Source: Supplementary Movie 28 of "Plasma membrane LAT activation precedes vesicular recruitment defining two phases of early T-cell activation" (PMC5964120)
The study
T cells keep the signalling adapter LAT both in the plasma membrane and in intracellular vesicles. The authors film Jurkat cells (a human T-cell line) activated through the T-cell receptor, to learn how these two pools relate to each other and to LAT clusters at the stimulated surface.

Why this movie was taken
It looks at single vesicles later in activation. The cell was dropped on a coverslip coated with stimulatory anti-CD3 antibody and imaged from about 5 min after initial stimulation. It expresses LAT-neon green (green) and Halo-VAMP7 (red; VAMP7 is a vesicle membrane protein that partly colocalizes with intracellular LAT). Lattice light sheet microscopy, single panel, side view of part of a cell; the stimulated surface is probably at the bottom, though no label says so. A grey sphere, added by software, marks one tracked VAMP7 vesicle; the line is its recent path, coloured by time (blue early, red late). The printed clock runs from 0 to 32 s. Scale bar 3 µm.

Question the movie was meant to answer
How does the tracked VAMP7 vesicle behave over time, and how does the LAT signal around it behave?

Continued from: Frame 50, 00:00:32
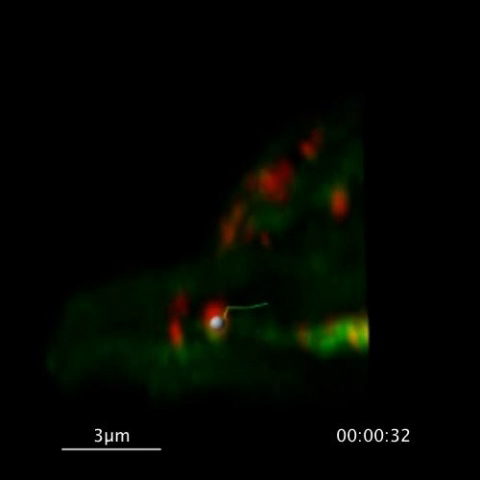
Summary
This activating Jurkat T cell keeps LAT in two places: concentrated at the base, probably the stimulated surface, and more weakly on some internal compartments. From other work, phosphorylated surface LAT assembles signalling clusters, and VAMP7 drives vesicle fusion and has been implicated in LAT delivery (PMC7916135).

The tracked VAMP7 vesicle began at the edge of a LAT-rich patch (0 s). It moved along the cell base, rising about 1 µm by 16 s, then running nearly parallel to the base until 25 s. It turned down at 28 s and was still descending at 32 s, ending about 2.8 µm sideways and 0.5 µm above its start. Its uneven but persistent steps suggest intermittent motor transport, though its mechanism was not visible. Meanwhile the cell kept spreading: the foot's outer edge advanced about 1.4 µm as the body above flattened. The patch gained LAT, by about half over the movie, with the largest single rise at 28 s. Other VAMP7 compartments regrouped and changed their LAT overlap.

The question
Partly answered. The vesicle's path is clear: it leaves the LAT patch's edge, travels mainly sideways with a modest rise (0–25 s), then turns back toward the base (28–32 s). It neither visibly fuses nor returns to the patch. LAT behaviour is less clear. Bright LAT stays in the patch and grows there, mostly after the vesicle has left. LAT near the vesicle is mostly faint, appears beside it at 22 s, is largely gone by 25 s, and returns at its lower edge at 28–32 s, reaching about half the patch's peak brightness. That late overlap could be cargo, acquisition or nearby membrane. The marker, projected depth, a probably tilted view and three-second intervals prevent a firm choice, so delivery and retrieval both remain unproven.

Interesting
1. The vesicle travels in the direction the foot extends, at about 0.09 µm/s net, and VAMP7 spots in the outer foot also shift outward by roughly 0.7 µm between 0 and 32 s. Vesicles may supply the spreading edge, or spreading may carry them along in part. In other Jurkat cells, receptor clusters move mainly inward at about 0.05 µm/s with actin flow (PMC12936205), which would not easily explain this movement. I am fairly sure of the direction, unsure of the link. Film microtubules and actin, and perturb kinesin or VAMP7.

2. The patch gains LAT, and VAMP7 appears at more places within it at 32 s than at 0 s. Vesicles gathering there could be adding LAT, or the growing patch could be capturing them. The LAT rise is clear and lies well inside the crop, but LAT moving in along the membrane or through the imaged depth could cause it; confidence in a link to VAMP7 is low because the crop cuts the patch. Image the whole contact by TIRF with pH-sensitive VAMP7 and LAT.

3. Flank compartments gain and lose LAT overlap within seconds, and one deep compartment nearly doubles its LAT at 28 s then loses most of that gain by 32 s. This could mean brief contacts or sorting between vesicles. The change is clear, but its cause is not: movement in depth, or any delay between channels, could mimic it. Use faster simultaneous two-channel volumes and measure LAT per vesicle.

